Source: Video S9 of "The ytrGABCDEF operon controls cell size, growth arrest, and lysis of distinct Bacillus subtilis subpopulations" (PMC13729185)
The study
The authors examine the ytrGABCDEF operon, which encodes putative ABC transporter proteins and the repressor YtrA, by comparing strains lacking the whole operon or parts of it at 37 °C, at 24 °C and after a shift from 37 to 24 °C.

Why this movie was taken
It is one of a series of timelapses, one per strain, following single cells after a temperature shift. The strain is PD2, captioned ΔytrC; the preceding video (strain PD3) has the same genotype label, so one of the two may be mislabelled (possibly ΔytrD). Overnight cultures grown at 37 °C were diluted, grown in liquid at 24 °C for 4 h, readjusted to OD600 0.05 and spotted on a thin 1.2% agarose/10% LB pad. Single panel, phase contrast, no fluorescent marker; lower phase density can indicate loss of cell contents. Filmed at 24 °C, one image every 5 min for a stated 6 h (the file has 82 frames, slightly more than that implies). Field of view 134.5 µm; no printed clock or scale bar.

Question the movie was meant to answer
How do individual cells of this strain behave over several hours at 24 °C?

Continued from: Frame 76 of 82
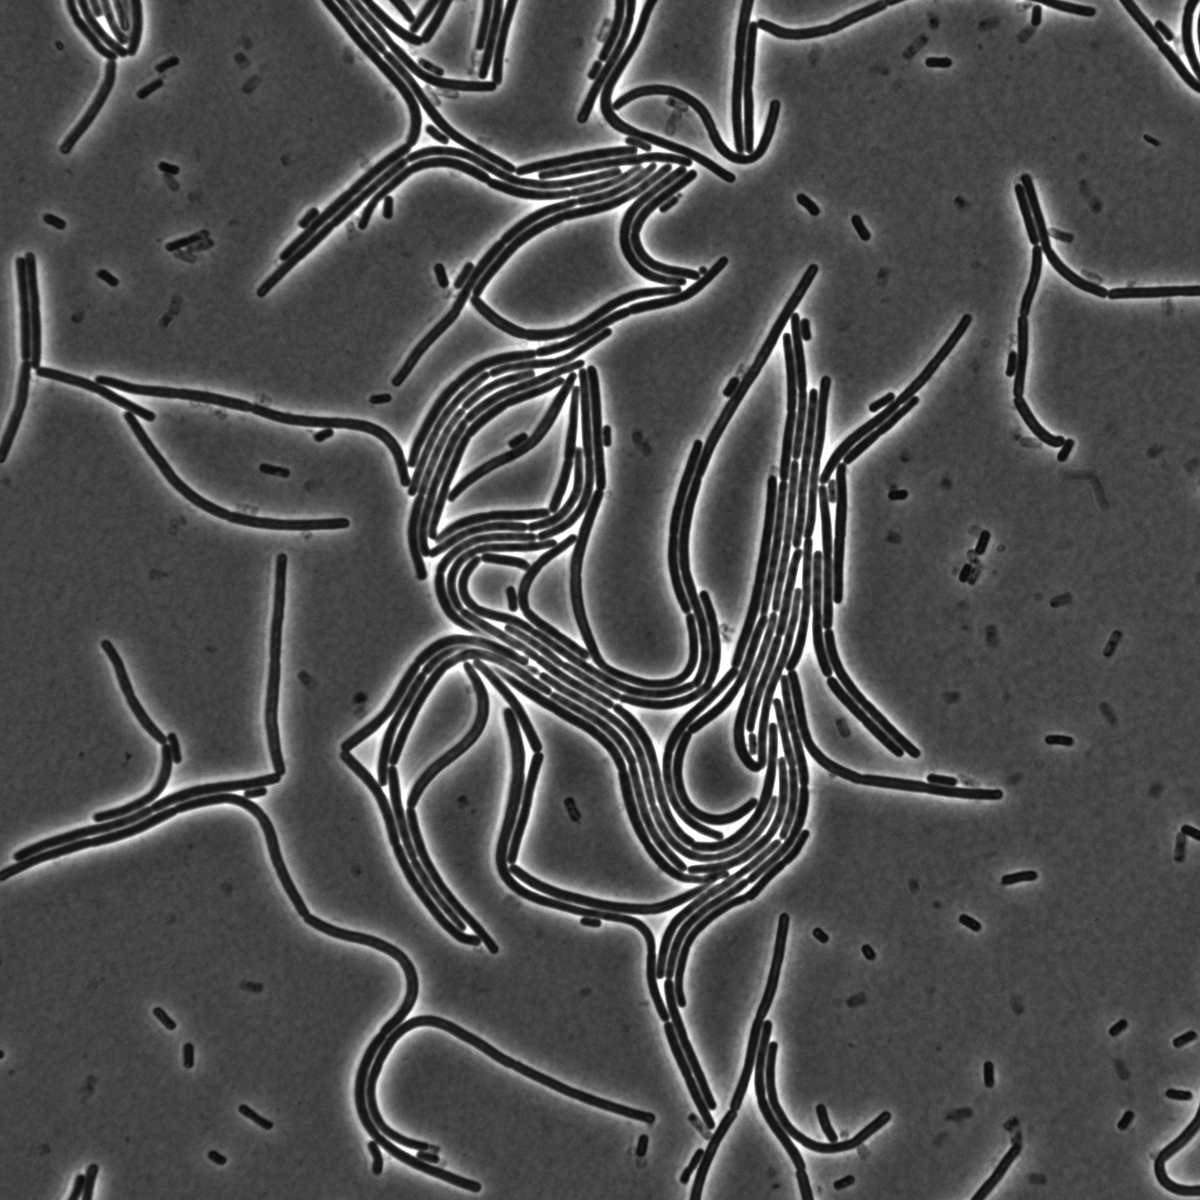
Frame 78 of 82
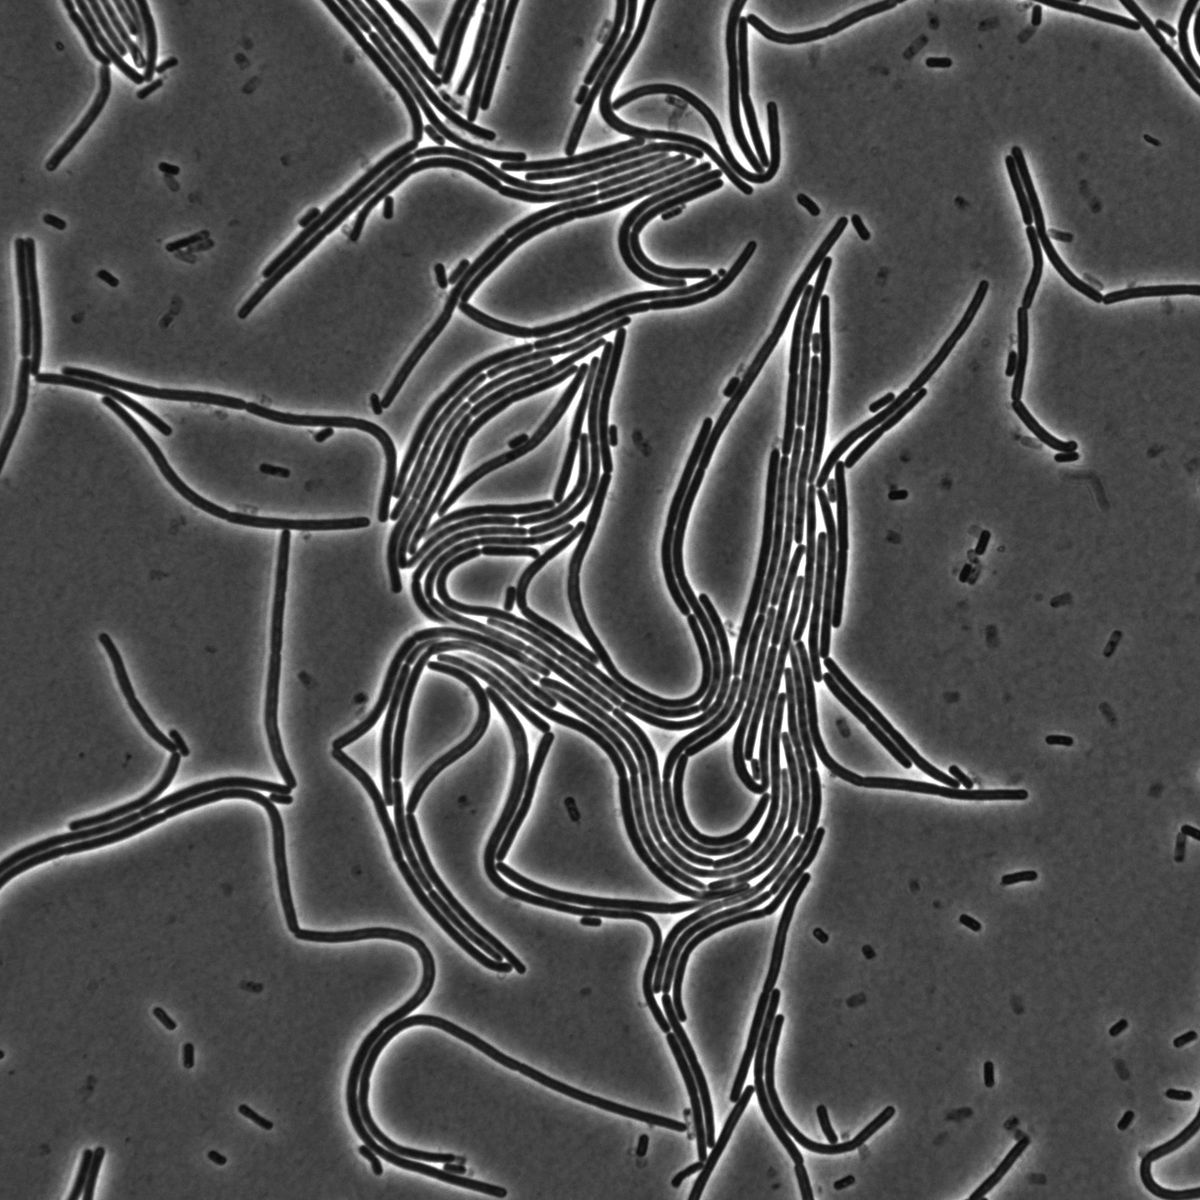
The growers still extend exponentially, and more of that growth now drives separate chains into one another. The vertical chain on the left and the neighbouring free arm each gain about 15–16% in 10 min (doubling in roughly 45–50 min), until the vertical chain's tip meets the arm.

Junctions keep giving way. The lower-left chain's smooth bend sharpens into a near right angle. In the upper cluster a tight corner opens in the last 5 min, freeing its ends, and the lower central chain parts so that sister ends overlap. Septa weakened by autolysins and then loaded still explain this best. Within the central U, strands slide past one another and close ranks while their sidewalls bend intact.

Some crowded segments there look paler but keep their outlines, probably tilting or overlapping, which makes the earlier squeezed-segment "lysis" less certain. Advancing tips rotate inert rods on the right, which stay dense; I see no clear new lysis.

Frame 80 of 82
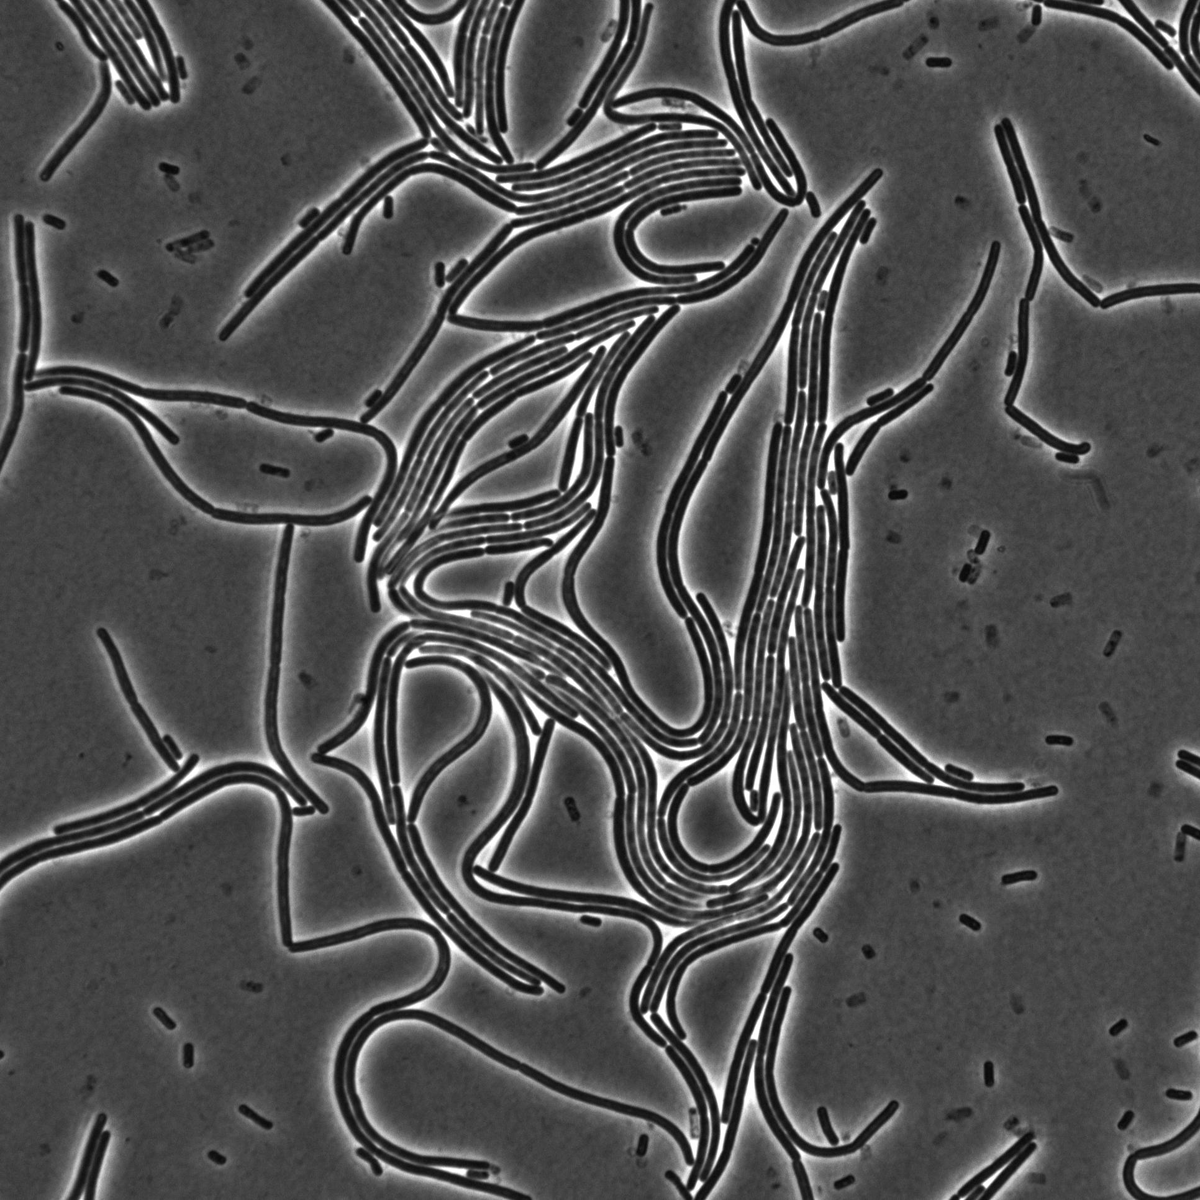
The growers still elongate at roughly 15% in 10 min in a free segment on the left, and crowding is now probably pushing cells out of a single layer. Along the shoulder of the central U, and where it pinches against the bundle above, more adjacent segments turn pale step by step while keeping their outlines, as free chains stay dense. Graded change confined to compressed spots favours cells tilting or stacking over lysis, though individual losses could hide there.

Free tips meet obstacles and bend. The left chain's lower arm curves up against its former partner and the central bundle, and the long lower chain's tip turns along the strand it hits. At the left fork and the lower central corner, sister ends part and overlap, again consistent with septa opening under load. In the upper cluster, a hairpin's arms close side by side.

Inert rods touched by advancing tips shift or rotate but stay dense and do not grow.

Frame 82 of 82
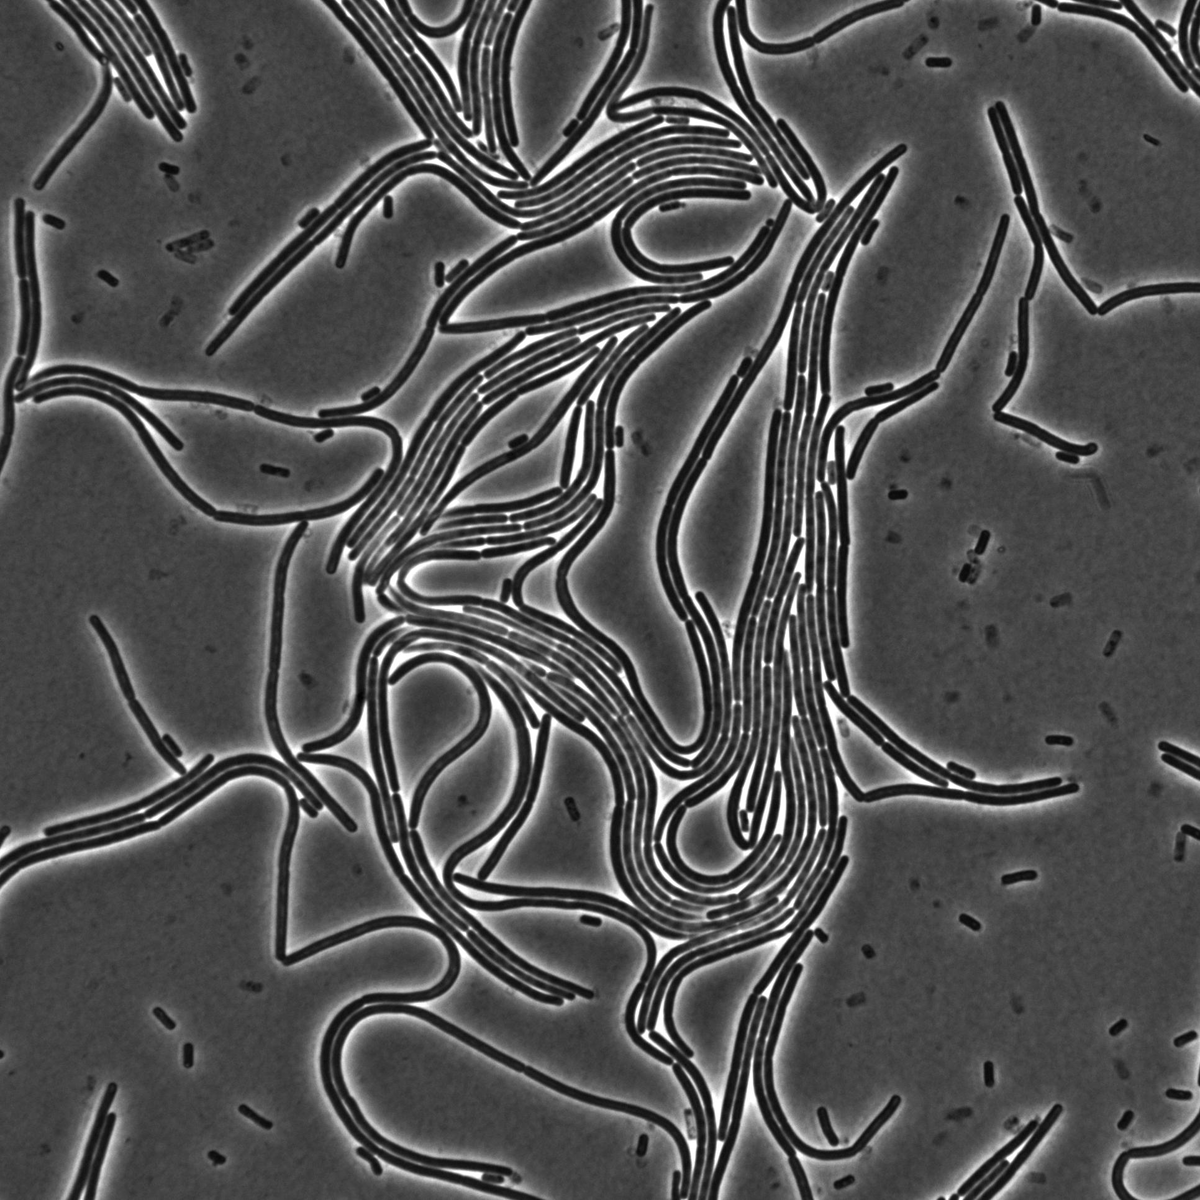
The growers end the movie still elongating, by roughly 10–15% in 10 min where free, with no clear slowdown beyond measurement error. Obstacles now steer that growth: the chain descending from the upper cluster hits the left chain and turns along it, and the vertical left chain bends as its tip stays pressed against the arm above. Just left of the central U, a sharp corner parts into two sister ends, again probably a septum thinned by autolysins and opened by load. Pale segments in the U's shoulder keep their outlines, favouring tilting or stacking over lysis.

Isolated short rods mostly stay dense and inert; one is rotated between the upper hairpin and an advancing bundle.

Over nearly 7 h, a minority of this strain leaves lag and grows, divides and stays largely intact at 24 °C, while many cells never grow. In the wild-type movie of this series, all intact rods in view grow from the first hour, so the split is not imposed by the pad or temperature alone. Linking it to the missing component, probably YtrD, still needs replicate fields, 37 °C comparisons and a confirmed genotype.

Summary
*B. subtilis* rods grow by inserting sidewall under turgor, while autolysins open the wall and separate daughters at septa. After 4 h of liquid culture at 24 °C, this population was already mixed: dense rods lay among a similar number of pale bodies that were probably lysed cells. Over the first hour most cells barely grew. A minority then accelerated steadily, lengthening by 30–45% in 55 min by 2 h 45 min and, in the fastest, roughly doubling in that interval by 4 h 35 min. Growth settled near a 45–60 min doubling time after about 5.5 h, with constant width, so wall synthesis kept pace.

Elongation outran separation, producing long, probably septate chains. From about 5 h, chains collided, buckled and opened at joints, most likely septa weakened by autolysins and loaded by growth. By 6 h 45 min they formed dense folded bundles, some paler where squeezed, probably from tilting or stacking. Most isolated short rods never grew; a few faded or lysed, and one growing chain lost its end cells.

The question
Individual cells follow two main fates at 24 °C. A minority, about a quarter of the isolated dense rods, leaves lag at different times, then grows, divides and stays largely intact (frames 34, 68, 82). Many dense short rods stay inert throughout, including some beside growers, and a few lose density: one below the central bundle abruptly between frames 45 and 46, another abruptly between frames 67 and 68. The end of one growing chain near the lower right lysed between frames 73 and 74, so growers are not immune, but the loss did not run along the chain.

The movie answers the descriptive question clearly for growers and only partly for inert cells, whose viability is unknown. In the series' wild-type movie, all intact rods in view grow from the first hour and none stays inert, so the lag and split are not general effects of the pad. The strain in the preceding movie (PD3) shows the same lag and split. Another study lists PD3 as ΔytrC and PD2 as ΔytrD (PMC12772383), so this strain is probably ΔytrD. With one movie per strain and no 37 °C movie, the cause cannot be assigned to mutation or cold.

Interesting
1. Growers often came from longer rods (median about 3.5 µm against 2.7 µm for non-growers), clustered toward the centre. Non-growing "small cells" with reduced length and width have been reported in strains overexpressing all or part of this operon, especially after a 37 to 24 °C shift (PMC13729164). The inert rods here are short but not measurably narrower, so they may or may not be the same state. Confidence is moderate: some short rods grew and some long ones did not. Test by scoring starting size, position and fate across many fields, with membrane-potential and viability dyes.

2. Non-growers lose density in two ways. Rods near the lower and right edges fade over an hour or more, whereas two others change within 5 min, one of them untouched. Slow leakage and sudden wall breach may be separate routes to death. Confidence is moderate, because neighbouring inert rods held steady at the same time. Test with propidium iodide, cytoplasmic GFP and autolysin mutants (*lytC*, *lytF*).

3. The final doubling time is rather fast for 24 °C in dilute LB, but several wild-type rods in the companion movie reach 50–60 min within the first two hours. The strain's growers therefore seem delayed rather than slowed. A shared cause, such as a pad warmer than stated, is possible. Confidence in the rate is moderate, in the cause low. Test with a thermometer in the pad and wild type grown alongside.

